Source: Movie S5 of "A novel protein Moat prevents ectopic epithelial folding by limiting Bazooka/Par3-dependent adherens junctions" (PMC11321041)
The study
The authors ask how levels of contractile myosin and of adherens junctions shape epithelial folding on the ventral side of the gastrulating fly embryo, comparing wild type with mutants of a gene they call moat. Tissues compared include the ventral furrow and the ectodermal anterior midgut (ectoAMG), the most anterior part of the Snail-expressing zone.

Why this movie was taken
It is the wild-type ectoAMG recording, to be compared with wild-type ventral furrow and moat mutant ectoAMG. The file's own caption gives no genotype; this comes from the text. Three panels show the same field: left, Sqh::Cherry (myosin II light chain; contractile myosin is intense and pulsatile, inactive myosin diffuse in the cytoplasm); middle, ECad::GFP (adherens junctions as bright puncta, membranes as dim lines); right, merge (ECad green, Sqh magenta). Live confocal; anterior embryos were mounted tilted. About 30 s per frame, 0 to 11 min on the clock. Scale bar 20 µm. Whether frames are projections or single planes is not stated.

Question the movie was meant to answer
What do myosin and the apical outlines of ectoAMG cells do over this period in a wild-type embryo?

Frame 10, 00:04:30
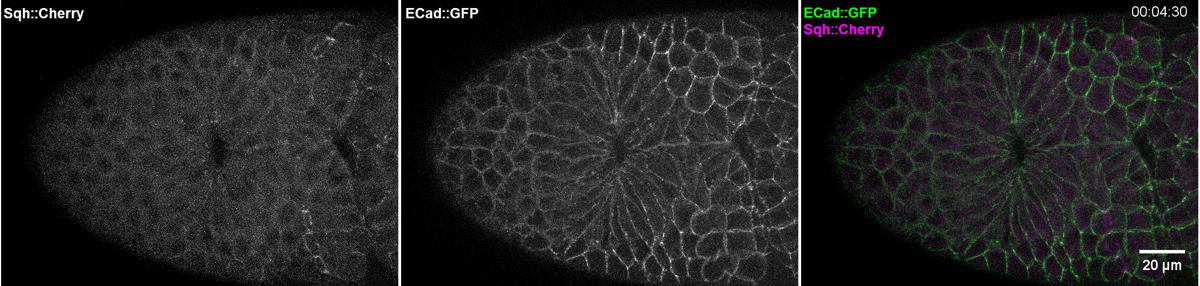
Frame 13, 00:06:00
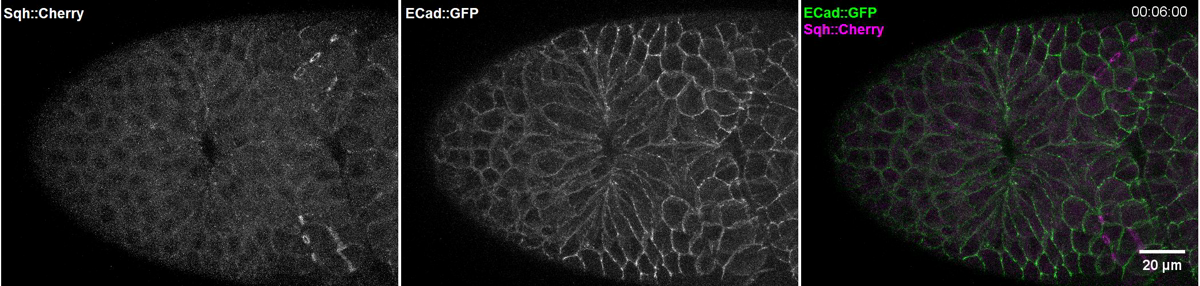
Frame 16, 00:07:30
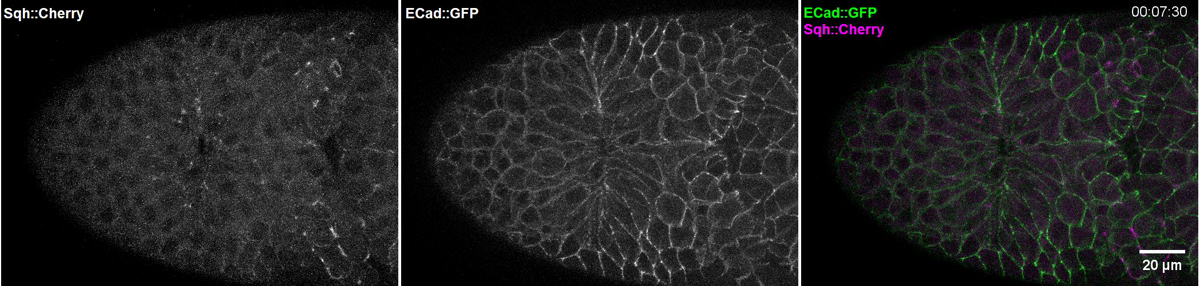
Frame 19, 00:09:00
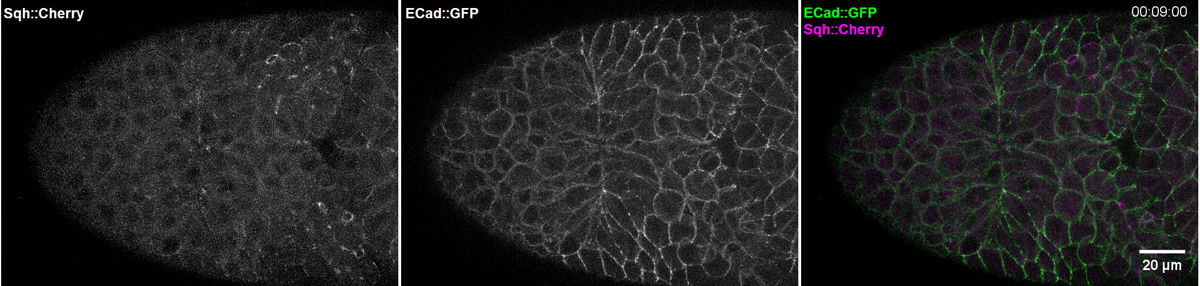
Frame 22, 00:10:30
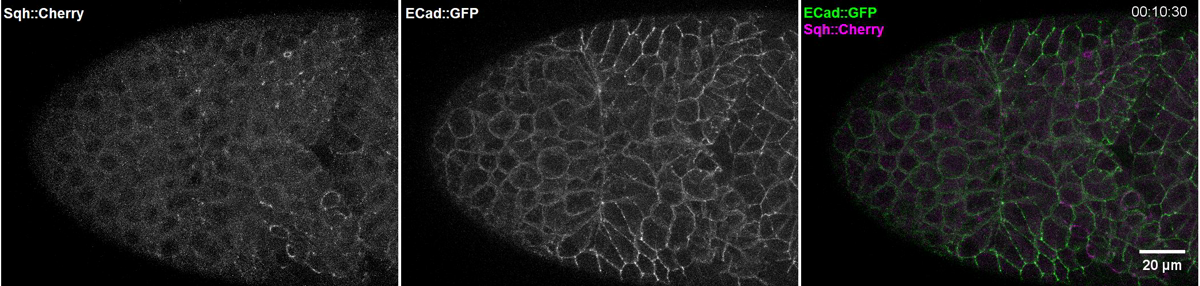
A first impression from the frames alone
A point-like pit becomes a transverse seam with two lateral convergence points. Seen: membranes first radiate from one midline focus. From frame 10 the lumen becomes a slit across the midline, and later the brightest E-cadherin sits at two points, one on each side, which move apart while the midline stretch is dim. Inference: the fold changes from radially symmetric to a crease perpendicular to the ventral furrow, so head-tail compression or contraction may exceed that across the midline. The two lateral points may be where the fold is still recruiting cells. Neither the axis switch nor the paired points are explained by the background.

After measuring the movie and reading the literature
Front end of fly furrow turns crosswise
In one normal fly embryo, the pit at the front end of the belly furrow narrows first mostly from the sides and then mainly from head to tail, drawing out into a crosswise crease with two bright tips that move apart before the crease fades, whereas in one moat mutant embryo the furrow stays lengthwise.

First, what is missing: there is only one live wild-type embryo, no depth data, no single-cell tracking past the points and no force test. Movie S1 is the same recording with a 20-frame offset (5 of 5 frames matched), so none of the five other movies opened is an independent repeat.

When a fly embryo gastrulates, its belly tissue folds inward along the midline. In front of that furrow lies the ectoAMG, which normally does not join the fold. The first reader saw a point-like pit become a crosswise seam with two bright lateral points, and asked whether the folding axis had changed.

The seam is there. A dark lumen appears at frames 3-4, is round at frames 6-7, is a slit across the midline by frame 9, and has nearly shut by frame 17. The E-cadherin points part from 9 to 53 µm at 4.3 µm/min, beginning earlier than stated. Both are brighter than same-row controls in 14 of 14 late frames, though they were picked as maxima. Myosin is clearly raised at the upper point (13 of 14) but hardly at the lower (3 of 14).

The name needs correcting: this is the Y-shaped front end of the ventral furrow, described in the text and drawn with a crosswise bar in Figure 1D.

The axis idea holds as movement in this embryo. Convergence across the midline falls from -0.131/min to about zero by S5 frames 7-10 and then reverses, while head-tail convergence stays between -0.03 and -0.055/min. The change is a loss of sideways convergence, not a gain along the body. Compression was not measured.

What the points are remains open. They outrun the flanking tissue in 9 of 10 point-windows, as a front closing outward would. But the lower point does not at frames 20-22, midline lips go on converging after the lumen shuts, and the lower arm beats the midline in only 1 of 6 windows. Recruitment and passive carriage are not excluded. Later the seam fades and disappears, by burial or by flattening.

One moat mutant recording keeps a lengthwise slit, and its sideways convergence exceeds head-tail convergence in 6 of 7 windows, though it declines. That the ectoAMG turns the furrow end sideways is an untested inference.

The fork is known and in the source paper. Its time course and the strain change were not found in the passages read or in searches; the classic descriptions could not be read. The authors' 37-µm stacks, resliced at the midline and at each arm, could settle it.

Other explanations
1. Oblique section or focus change only (the reader's refuter), about 0.15 as the whole cause. For: no z data, tilted mount, curved surface. Against: tracked texture keeps head-tail convergence while lateral convergence stops, and fixed embryos have the fork. Not excluded; curvature may bias the rates.
2. Points actively recruit cells, about 0.25. For: lips converge at both arms in 6 of 6 windows, up to 4.5 um/min at the upper arm (f13-16), and the lower arm again reaches 2.2 at f20-22; upper-point myosin is raised in 13 of 14 frames. Against: upper-arm convergence drops to 1.3 (f17-19) and 0.2 (f20-22) while the points still part; lower-point myosin is raised in only 3 of 14 frames; convergence is not focused on the lower arm. Cells were not tracked across the points.
3. Points carried by sideways expansion, about 0.25. For: late lateral expansion up to +0.046/min; the lower point at f20-22 does not outrun its tissue. Against: 9 of 10 point-windows outrun the tissue, and the points part before expansion begins.
4. Cells resurface at the midline, about 0.1 during S5. Against: midline lips converge in 6 of 6 windows. The later loss of the line in S1 could be burial or flattening; cannot tell.
5. Mitotic domains contribute, about 0.3, untested. For: myosin rings and large rounded cells beside the cleft. Against as sole trigger: the mutant also has large rounded cells behind its slit without a transverse seam.

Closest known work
Nearest: PMC11321041 (source, opened). Same: the structure, named and drawn as the Y-shaped furrow end, and the mutant's medial pull. Left as new: the time course of the arms and lumen, and the strain-axis change, in one embryo.
PMC12527948 (opened, searched passages): head mitotic domains and germ-band extension compress neighbouring tissue and fold it, with strain rates; it concerns the cephalic furrow and ectopic folds.
PMC7054018 (review, opened by keyword): no mention of anterior midgut, anterior end or Y/T shape.
PMC9187723 (abstract only): propagating ventral furrow from embryo-scale buckling; no crosswise arms in the abstract.
PMC5693868 (abstract only): the ventral furrow forms and then unfolds in Brd mutants.
Classic descriptions cited by the source for the Y shape (Hartenstein 1985, Technau and Campos-Ortega 1985, Reuter and Leptin 1994) were not available to me and may describe the sequence.

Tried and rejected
S1 as an independent repeat: rejected, same recording. First combined script returned nothing, redone. Lumen tracking after f17: locks on a dark cell. 'Midline dim' as loss of junctions: mostly the lumen, back to null from f18. 'ectoAMG pit' label: rejected. S4 as a test of the switch: too short. An earlier draft said tissue beside the points moved at only 0.3-1 um/min and that arm convergence simply wanes; a check contradicts both for the lower arm at f20-22, and this is corrected here. Myosin raised at both points: holds for the upper, only f15-17 for the lower.

